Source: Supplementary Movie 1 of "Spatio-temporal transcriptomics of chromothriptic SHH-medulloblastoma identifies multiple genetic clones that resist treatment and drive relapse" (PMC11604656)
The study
The authors use spatial transcriptomics on patient tumours and patient-derived xenografts to compare medulloblastomas with and without chromothripsis (massive chromosome rearrangement). They also use live imaging of cultured tumour cells to study possible cell-to-cell communication.

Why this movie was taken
It is one of three movies of DAOY cells, a human p53-deficient medulloblastoma line, each with a different calcium dye. This one is most likely Calbryte 590 (file order and orange colour; the Rhod-2 movie could look similar). Cells were grown as a 2D layer on Matrigel for three days, loaded with dye for 30 min and imaged by confocal microscopy (20X) at 37 °C and 5% CO2. No drug or stimulus is mentioned. Single panel; orange, brighter when intracellular calcium rises. The printed clock runs from 00m00s to 04m56s over 85 frames, about 3.5 s apart if evenly spaced. The white bar above the clock is a time progress bar. Scale bar (bottom right) 100 µm.

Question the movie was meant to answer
Does the intracellular calcium signal change over time in these cells and, if so, in which cells and with what timing?

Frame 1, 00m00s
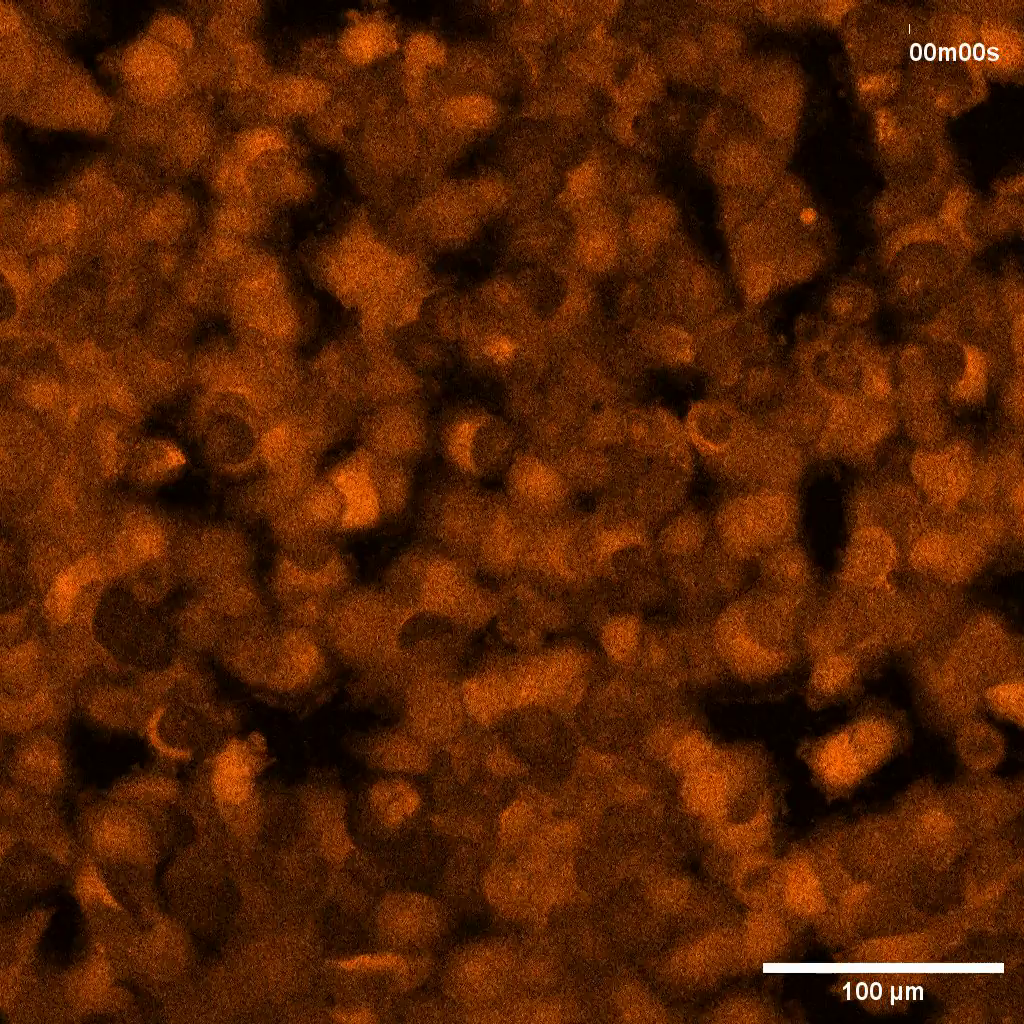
These DAOY medulloblastoma cells form a crowded, nearly continuous layer, broken by a few cell-free gaps, so most cells touch several neighbours. Cells generally hold cytosolic calcium near 100 nM by pumping it out across the plasma membrane and into the endoplasmic reticulum. A transient begins when IP3 receptors release the stored calcium or plasma membrane channels admit it, and it ends as the pumps clear it. In other coupled cells, IP3 or calcium passing through gap junctions, or released ATP acting on purinergic receptors, can carry the signal to neighbours. With no stimulus mentioned, the movie asks whether such signals arise spontaneously, and whether neighbours fire together, in sequence or independently.

At the start, nearly all cells have taken up Calbryte 590, and most give a low to moderate signal, consistent with a layer largely at rest. A few compact or rounded cells are brighter, but a non-ratiometric dye cannot separate higher calcium from greater thickness or loading in one frame. Some cells show a bright crescent beside a dark round area, probably cytoplasm squeezed around a nucleus or vacuole, though a poorly loaded neighbour could look similar. No cell can yet be called active; that needs a change over time.

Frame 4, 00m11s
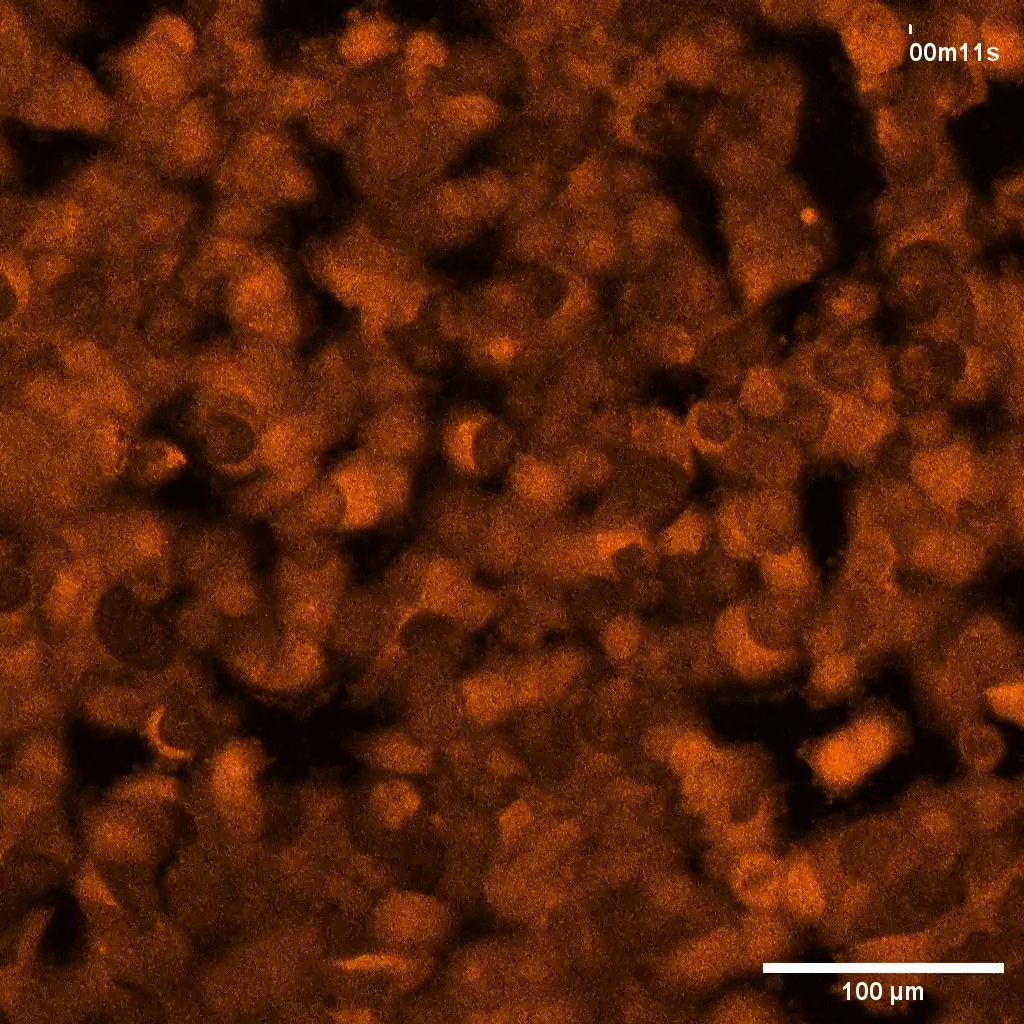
Individual DAOY cells are probably beginning to raise cytosolic calcium without any mentioned stimulus, while most of the layer stays near its resting level. A compact cell at the lower end of the slot-shaped gap brightens by 5 s and is still bright at 11 s; a small cell above the gap, roughly 75 µm away, stands out only at 11 s. A few others brighten too, including a cell at the upper edge. A sustained rise over seconds would fit store release or calcium entry outpacing the pumps, though the dye cannot tell these apart.

The cells between the two do not brighten in order, so this looks more like scattered, unsynchronised activity than a travelling wave. Some cells dim meanwhile, including one crescent-shaped cell, which could be calcium clearance. However, several cell outlines and dark rounded areas have also sharpened, so a small focus shift could explain part of both changes. Rises that later fall in the same cells would strengthen the calcium reading.

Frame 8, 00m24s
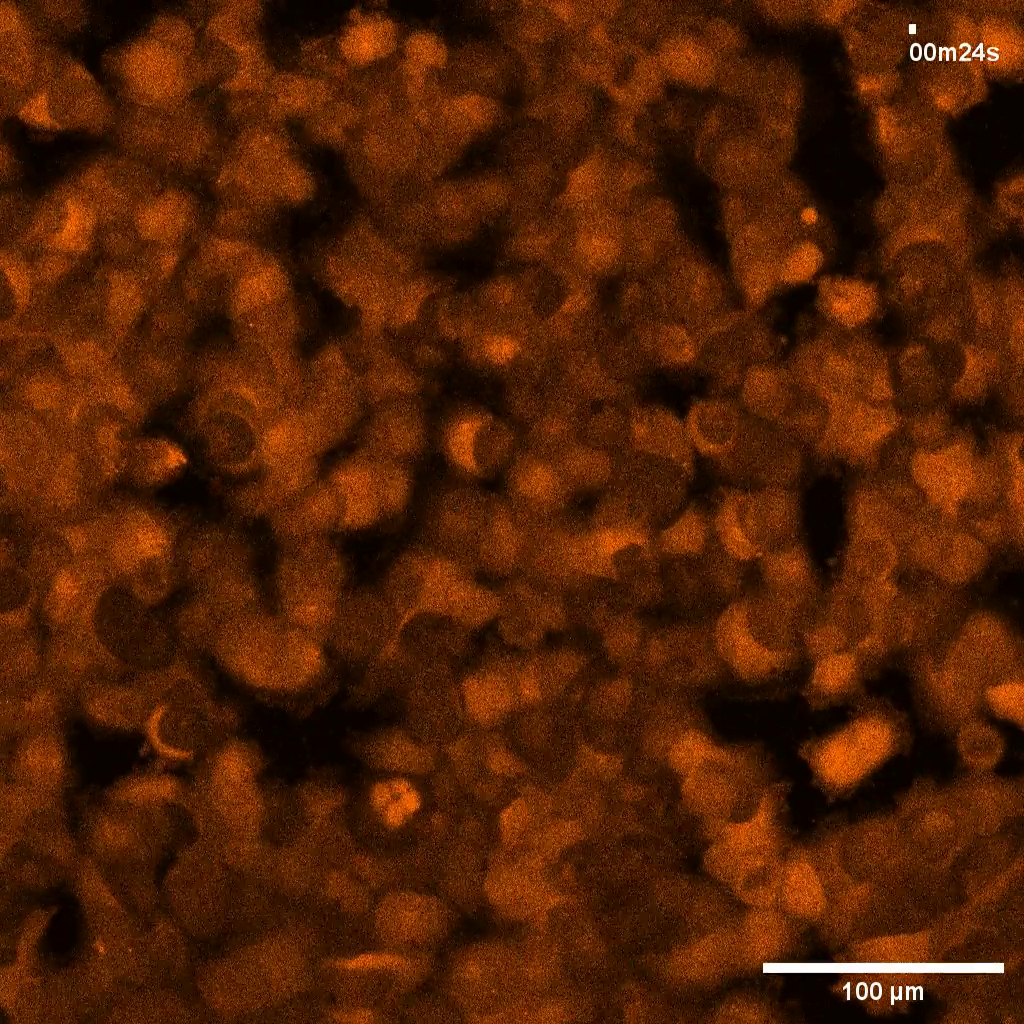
DAOY cells are now completing spontaneous calcium transients, and these already differ in duration while most neighbours stay steady. The cell at the upper edge more than doubles its signal by 13 s, loses over half of that rise by 18 s and is back near its starting level by 24 s. A cell beside the small gap left of centre fills with signal at 18–20 s, then falls back to its persistently bright tip. Such local reversals are hard to explain by a focus shift, and fit release or entry followed by pumping. The two cells flagged near the slot-shaped gap clear more slowly: at 24 s each still holds roughly half of its rise, so release or entry probably continues while the pumps work.

Timing differs between cells. A compact cell at the foot of the long upper-right gap rises by 13 s and stays high, as does a lobed, rounded cell in the lower layer, perhaps blebbing or stressed. A cell about 25 µm from the former lights up only at 24 s. That could be a relayed signal, but one pair with a lag of roughly 10 s could equally be coincidence; no wave crosses the layer.

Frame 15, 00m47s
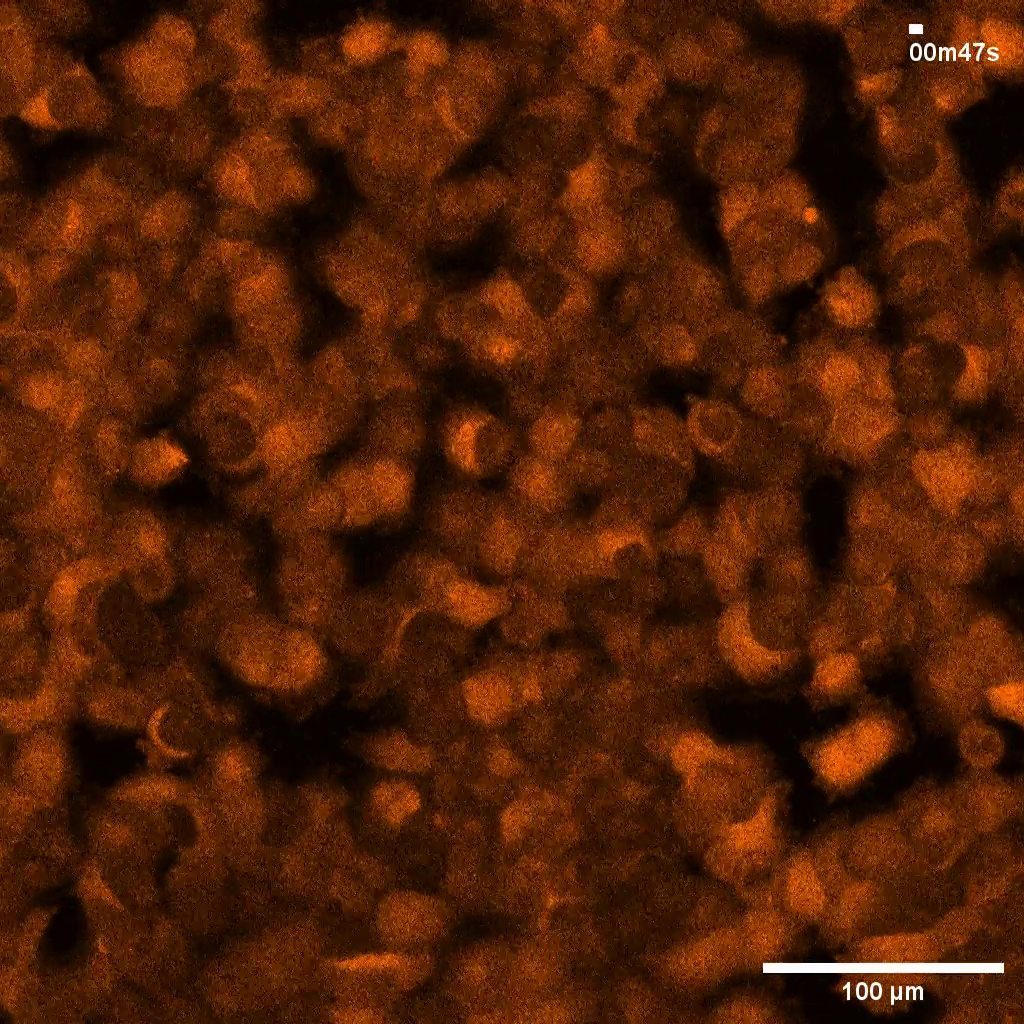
DAOY cells now separate into brief and sustained signallers. A cell in the upper left climbs from 20 s, peaks at 28 s and has lost about two thirds of its rise by 41 s, fitting release that stops and is then pumped away. A round cell just below the foot of the long upper-right gap instead doubles its signal between 20 and 28 s, dips only partly at 32 s and strengthens again to 47 s. Because it never returns to its starting level, this is one long elevation with a dip, not two transients; continuing release or entry could hold off the pumps, though a change in cell height could add to it.

Other cells keep their own timing. The cell with the bright tip fills again by 28 s and stays moderately bright to 47 s. One cell right of centre nearly doubles at 32–34 s, while the compact cell at the lower end of the slot-shaped gap is back near rest by about 41 s, some 35 s after it rose. The lobed cell in the lower layer declines slowly, and its lobes merge into a smoother outline, so reshaping or focus may contribute.

The cell that lit at 24 s fades over about 20 s, though a dark rounded area now lies there. The round cell rises about 4 s after it, roughly 50 µm away, and stays high as it fades. A relay could start such a rise, but could not alone sustain it.

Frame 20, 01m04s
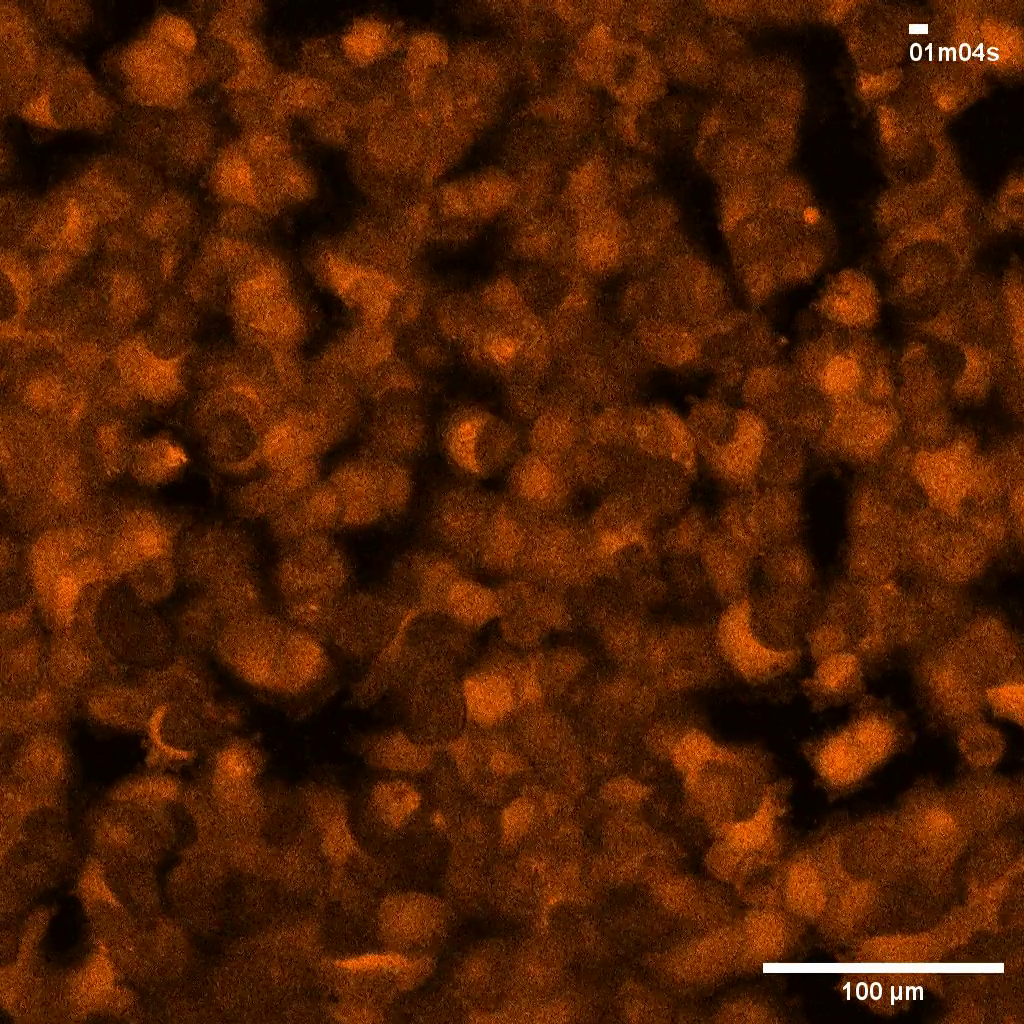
DAOY cells keep firing single-cell calcium transients, and one now clearly repeats. At 56 s three cells brighten together: one in the upper left, one about 120 µm away beside the upper-left gap, and one near the lower-left corner. The upper-left cell is the one that peaked at 28 s, so its calcium stores and release channels can recover within half a minute. Most cells between the three stay steady, so a shared timing is more likely coincidence than a wave. A neighbour about 40 µm from the corner cell had risen at 51 s, which leaves a local relay possible there.

Durations and shapes differ. The upper-left cell loses much of its second rise by 60 s. The corner cell more than doubles, drops by about half of that rise by 60 s, then holds a plateau to 64 s, as if a burst of release gives way to slower release or entry that balances the pumps. The cell beside the gap stays raised to 64 s. A compact cell just below the layer's centre dims by 56 s and recovers by 62–64 s, another candidate for repeated signalling.

Right of centre, one cell brightens along its edge from 60 s, and another about 30 µm away, curved around a dark ring, peaks at 64 s. This could be a local relay, but one sequence cannot exclude independent firing.

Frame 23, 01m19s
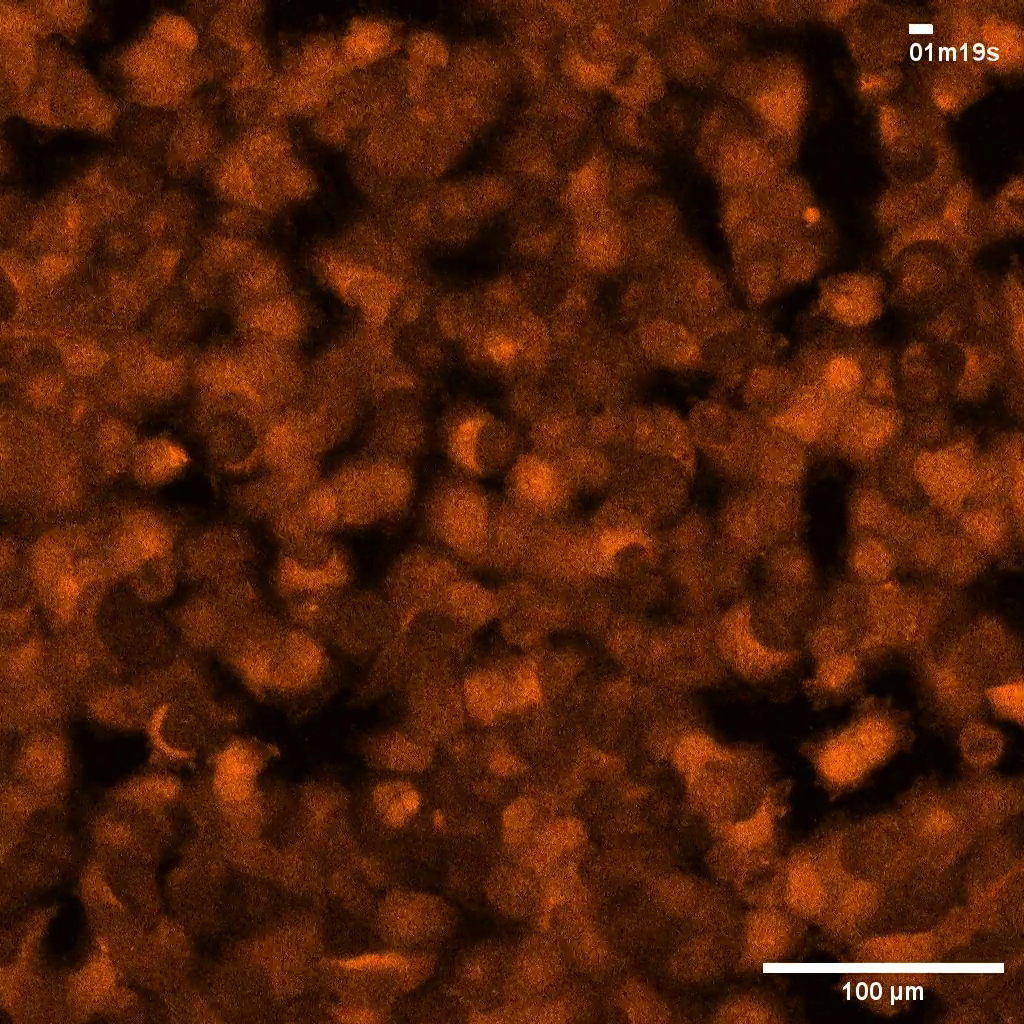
DAOY transients continue to start and end on separate schedules, though the right-of-centre episode is followed by a rise next door. The curved cell that peaked at 64 s is down by 71 s, fitting rapid calcium clearance, and the edge signal about 30 µm away also weakens. At 79 s a broad cell about 20 µm from the curved one, beside the persistently bright round cell, nearly doubles its signal. A delay of about 15 s after the curved cell's peak could be a slow relay through released ATP or gap junctions, but the broad cell rises only after its neighbour has nearly recovered, and other neighbours stay steady.

New activity also starts elsewhere. A rounded cell left of the layer's centre rises by 71–73 s and stays high at 79 s, as does an elongated cell in the lower left. Another beside the long upper-right gap stands out at 79 s. Near the lower-left corner, a neighbour of the cell that fired at 56 s flashes at 71–73 s and dims by 79 s, while the corner cell still holds its plateau.

Just below centre, the compact cell fades by 71 s while the wedge-shaped area touching it brightens, until the two are similar. Gap-junction coupling could do this, but so could two lobes of one cell changing shape. Dark areas nearby also fill in, so a focus shift may contribute there.

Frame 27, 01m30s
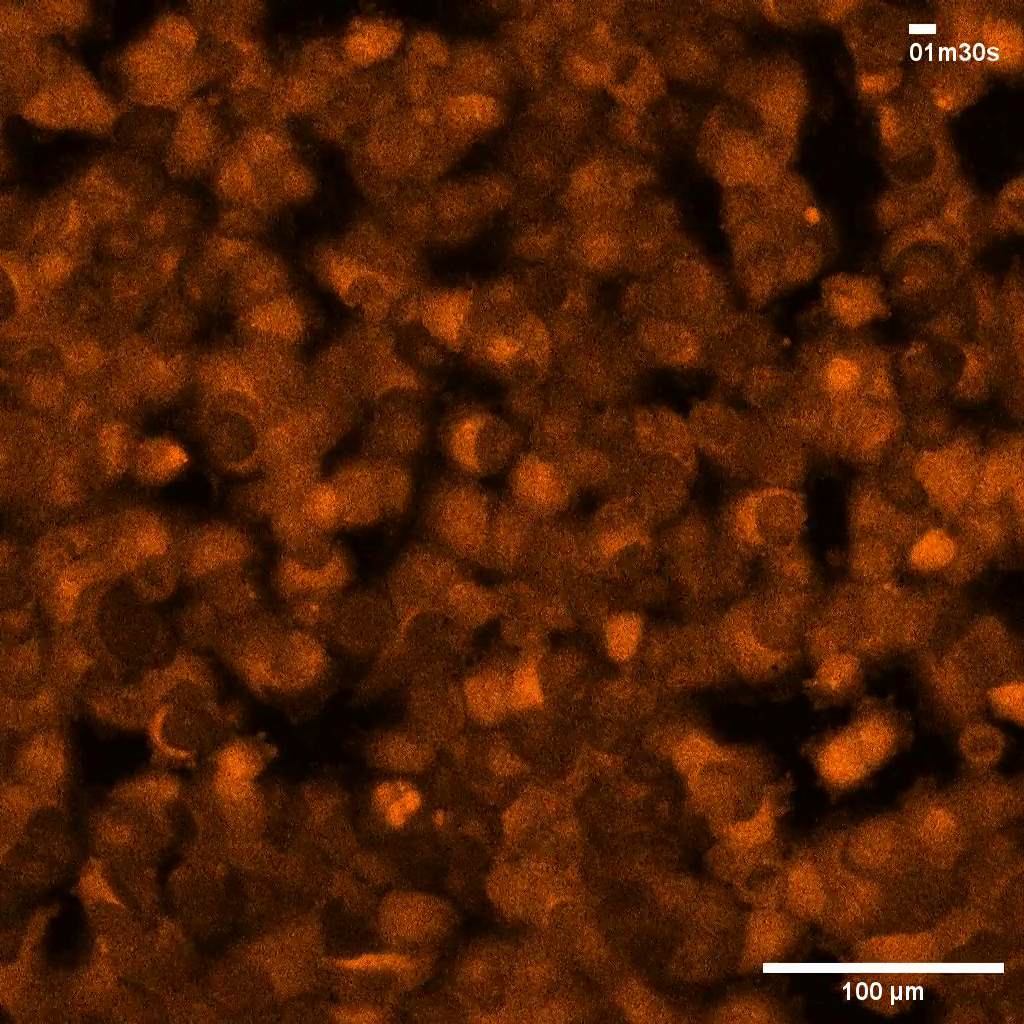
DAOY cells continue to recruit new, scattered calcium signallers while earlier ones switch off. A small cell below and to the right of the layer's centre starts to rise at 86 s and is strongly bright by 90 s. Another, about 130 µm away beyond the slot-shaped gap, goes from inconspicuous to bright within the last 4 s, and a third, above and left of the centre, also stands out by 90 s. Such steep onsets fit a regenerative process, probably calcium-triggered opening of more IP3 receptors, though entry through membrane channels is possible. Most cells between them stay steady, so no wave links them.

Clearance continues elsewhere: the rounded cell left of centre and the one beside the long upper-right gap have partly dimmed by 90 s.

Just below centre, the wedge-shaped area touching the compact cell becomes the brighter of the two, peaking at 86 s, while the compact cell changes little. This favours two separate cells over two lobes of one, and argues against strong calcium coupling between them. The wedge-shaped cell also peaks about 4 s before the small cell roughly 45 µm away, so a relay between those two is possible. Beside the slot-shaped gap, a crescent appears around a darker round area from 86 s, where reshaping or focus could mimic a rise.

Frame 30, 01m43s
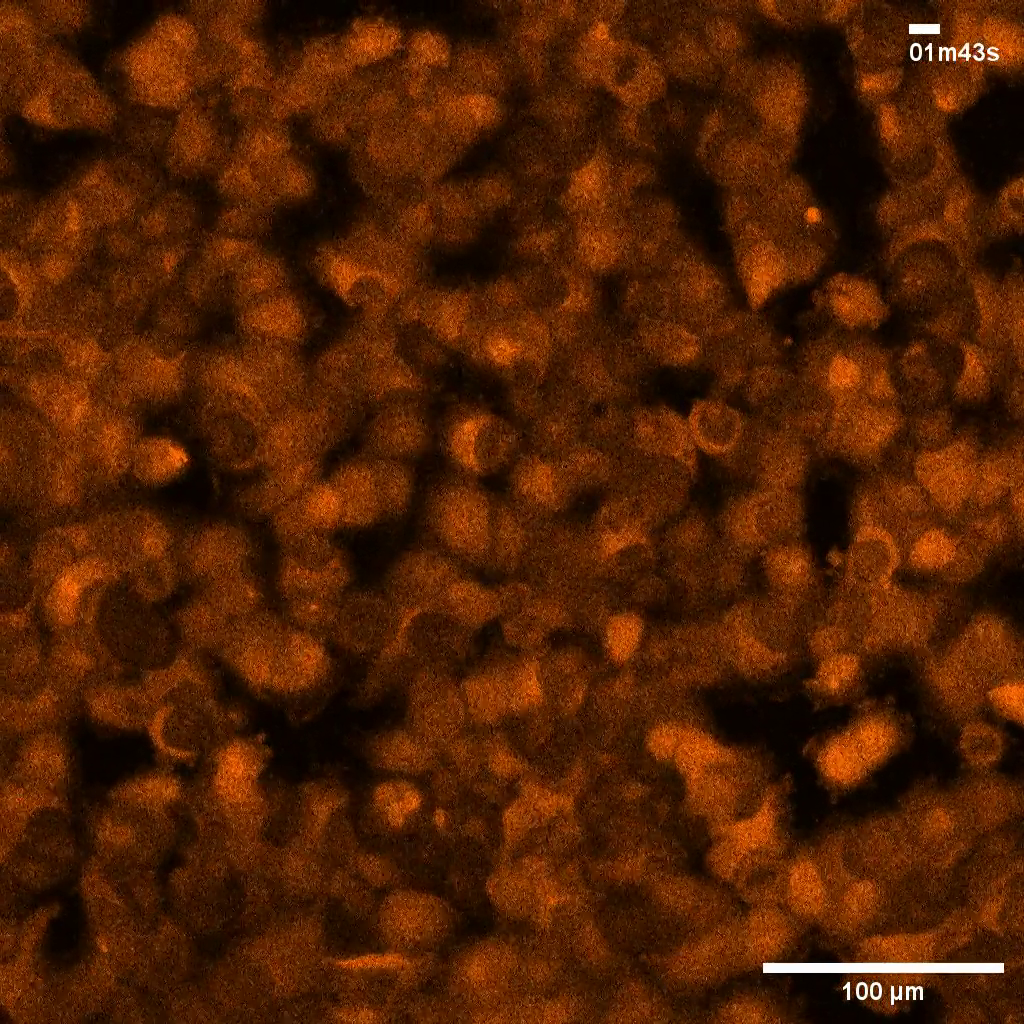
DAOY cells again differ in how long they hold calcium up. Of the two that were bright at 90 s, the one beyond the slot-shaped gap drops sharply by 96 s and partly recovers by 103 s, while the one below and right of centre stays high. Prolonged release or entry could sustain the second, though slow clearance would look similar. The compact cell just below centre also dims.

A possible local relay appears along the left edge of the large lower-right gap: two cells near its lower end strengthen by 96 s, one further up by 100 s, and its tip or a neighbour by 103 s, spanning roughly 50 µm. Gap junctions or released ATP could carry this, but reshaping or independent firing remains possible.

The crescent beside the slot-shaped gap fades by 96 s, while rings appear around dark round areas in two other places. Their dark centres are more likely vacuoles or blebs than nuclei, since calcium and these dyes usually enter nuclei. Focus could also contribute.

